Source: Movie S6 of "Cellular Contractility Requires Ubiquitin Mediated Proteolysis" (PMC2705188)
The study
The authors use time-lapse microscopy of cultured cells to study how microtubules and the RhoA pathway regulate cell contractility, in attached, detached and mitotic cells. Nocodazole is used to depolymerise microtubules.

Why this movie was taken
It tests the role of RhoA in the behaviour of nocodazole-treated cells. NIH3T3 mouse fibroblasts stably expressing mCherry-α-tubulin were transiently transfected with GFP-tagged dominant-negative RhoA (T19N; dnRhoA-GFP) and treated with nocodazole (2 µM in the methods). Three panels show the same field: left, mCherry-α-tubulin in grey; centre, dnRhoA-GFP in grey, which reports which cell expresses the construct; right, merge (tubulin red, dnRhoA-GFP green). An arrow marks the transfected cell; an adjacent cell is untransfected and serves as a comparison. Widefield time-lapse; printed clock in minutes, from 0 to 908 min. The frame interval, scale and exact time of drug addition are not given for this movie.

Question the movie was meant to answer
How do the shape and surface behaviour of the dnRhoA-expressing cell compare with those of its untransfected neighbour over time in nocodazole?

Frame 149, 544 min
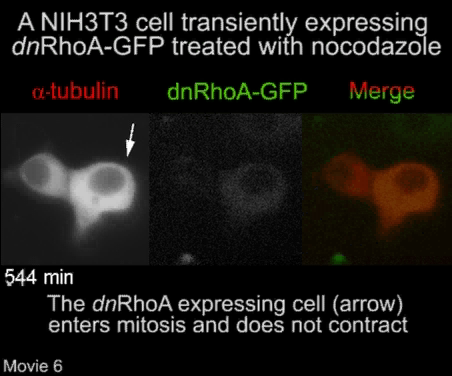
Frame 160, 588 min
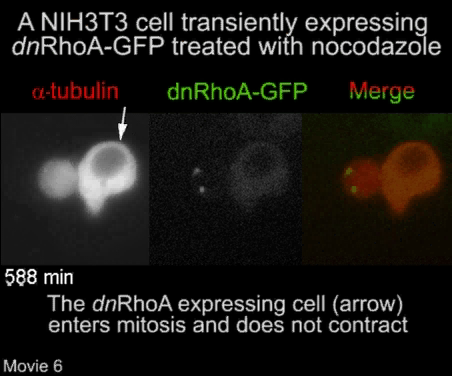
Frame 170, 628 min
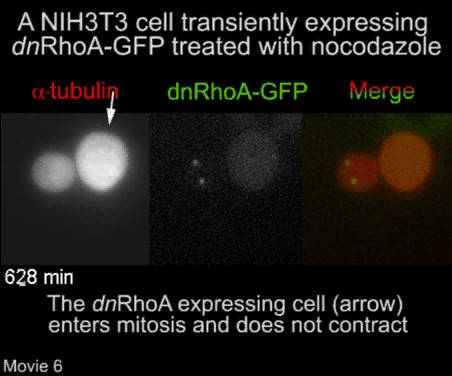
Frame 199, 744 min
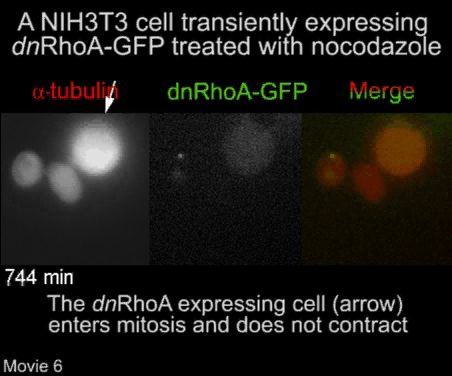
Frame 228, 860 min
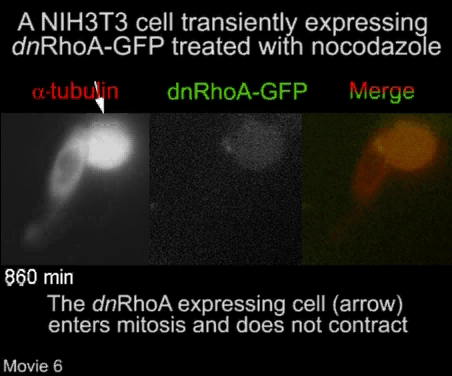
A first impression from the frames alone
Mitotic entry appears to switch cortical restlessness off for nearly two hours, then it returns while the cell is still arrested. Seen: the neighbour changes its projections in almost every sample until about 544 min, is a smooth sphere from about 568 min, elongates by 680 min, then pinches and buckles to 808 min before a nucleus is visible. Microtubules are presumably absent throughout, so their loss alone cannot explain active, quiet and active phases. Established: mitotic kinases phosphorylate and restrain GEF-H1, and the inhibition is relieved around cytokinesis; high Cdk1 also restrains furrow-type RhoA signalling. Inference: the quiet phase may be GEF-H1 or Ect2 held in a mitotically inhibited state, and the second phase its release as Cdk1 slowly leaks away. The contractions before and after entry could then use different GEFs.

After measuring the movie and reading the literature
Drug-treated dividing cell pauses before it contracts
In this movie one fibroblast without microtubules goes still as it rounds up for division and pinches one to two hours later; four of five other cells in the paper's movies also waited about an hour or more and one did not, the cause is untested, and the proposed one (slow loss of a mitotic kinase) is not supported.

Not tested, because the movie cannot show it: RhoA or GEF activity, cyclin B, adhesion, DNA. The cause of the pause is therefore inference.

The sequence itself is seen in one cell. The untransfected neighbour changes its outline by 3-7 pixels per 4-min frame until about 540 min, then by 0.4-0.7 pixels at 568-668 min, the level of the round dnRhoA cell. It then elongates, forms a waist at 692-696 min and becomes lobed and branched by 788-808 min. Strict stillness lasts about 65-70 min, since slow elongation starts near 630 min. Focus worsens over this time, so small blebs could be missed.

Quieting begins 12-20 min before the nuclear envelope breaks down at 564-568 min. That fits ordinary mitotic rounding, which in HeLa cells also starts before breakdown. Against a purely RhoA-independent interphase phase, the dnRhoA cell was clearly quieter than its neighbour for most of interphase.

Elsewhere, 4 of 5 cells wait about an hour or more between rounding and furrowing: S4B about 64 min, S8C about 150, S9B at least 70, S9C 60-70. S8B waits at most 16. These support a delay more than a still sphere: S4B was still rounding until about 540 min, and S8C and S9C ovalled in passing.

The proposed cause is weak. In the paper, 92% of 135 cells with nondegradable cyclin B1 contract in nocodazole, and in S5B lobes appear about 8-12 min after spindle loss. So cyclin B1 loss is not required for contraction. This is not a clean refutation of a role in timing: the S5B cell had been mitotic for over a day, was misshapen beforehand, and a neighbouring cell may contribute to one lobe. Goat oocytes, where falling MPF makes a ring constrict, point the other way. Prometaphase HeLa cells have Ect2-dependent RhoA activity, so a smooth sphere need not have its GEF switched off. For this cell, one waist followed by respreading leaves early mitotic exit open; 'still arrested' is not shown.

The paper reports the contraction but not the delay. Figure 5 jumps from 9.5 to 13.5 h, Figure 2B from 7 to 9 h, and its Discussion already rejects a need for Cdk1 inactivation. What is left is a modest unreported delay in 5 of 6 selected cells, with wide spread and no known cause. Timing many cells from envelope breakdown with RhoA and cyclin B reporters would decide.

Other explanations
A. First reader: GEF-H1/Ect2 inhibited by mitotic kinases, released as Cdk1 leaks away. For: quiet follows breakdown for 65-70 min; kinase inhibition of GEF-H1 is recalled, paper not found. Against: the paper scores 92% of 135 cyclin B1-DM cells contracting after nocodazole; in S5B the cell is lobed about 8-12 min after spindle loss; S8B needs at most 16 min. Limits of that test: the S5B cell had been mitotic for over a day, was already misshapen before the drug, other cells move into the field so one lobe could be a neighbour, and GEF activity was not measured. Cyclin B1 loss is thus not necessary for contraction in general, but it could still time the onset in a cell entering mitosis. About 10%. Different GEFs before and after entry: untested; the paper finds Ect2 needed in mitosis.
B. Early mitotic exit furrowing in this cell. For: single waist, mottled lobe, respreading by about 860 min; S9B pinches into two and respreads. Against: S4B furrows at many sites for over 5 h. About 20%.
C. Slow detachment or removal of an inhibitor sets the delay. Fits the paper's model; no test here. About 20%, not exclusive.
D. Focus or glare. Defocus is real, but delays are seen in phase contrast. Under 5%.
E. Contact with the dnRhoA cell. S4B and S8C show delays without such a partner. About 5%.
F. The delay is only unfinished rounding. For: in S4B the axis ratio rises from 0.71 at 484 to 0.93 at 544 min and indentation starts at 548. Against: the Movie S6 cell was circular by 564 and stayed so for over an hour. Plausible for S4B, not for this cell.

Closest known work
Nearest, opened: PMC2705188 (source). Same contractions in the same cells, and the argument that a fall in Cdk1 is not essential. Left as new: only the delay between rounding and furrowing (5 of 6 cells counted) and its spread, which the paper calls immediate.
Nearest for the quiet phase, opened by passages: PMC3763371. Ect2 drives rounding and cortical RhoA activity in prometaphase; rounding begins about 6 min before breakdown. Differs: HeLa, STLC arrest, no later contraction phase in the passages read.
Opened by passages: PMC2938347. Goat oocytes; rising MPF assembles an actomyosin ring, falling MPF makes it constrict through RhoA. This favours the first reader's idea in another cell type.
Listing only: PMC6395754 (Cdk1 and DIAPH1 keep metaphase tension constant), PMC7115952 (furrowing independent of cell cycle stage).
Not found in open searches: the GEF-H1 mitotic kinase paper and Niiya et al.; recall or the source's citation only.

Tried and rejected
Whole-panel frame differences mix both cells and panel shifts. Threshold masks merged cells or followed glare. Radial profiles replaced them but misplace some rays at interphase nuclei; for the dnRhoA cell at about 508-612 min the trace partly follows its nucleus, so its 3.7-4.0 px there is not used and only its visible reshaping is. Union solidity of the late lobes was spoiled by glare. The S4B mask fragments after 580 min, so only earlier values are used. S8 and S9 delays were read by eye from sheets spaced 8-16 min or more and were not segmented.

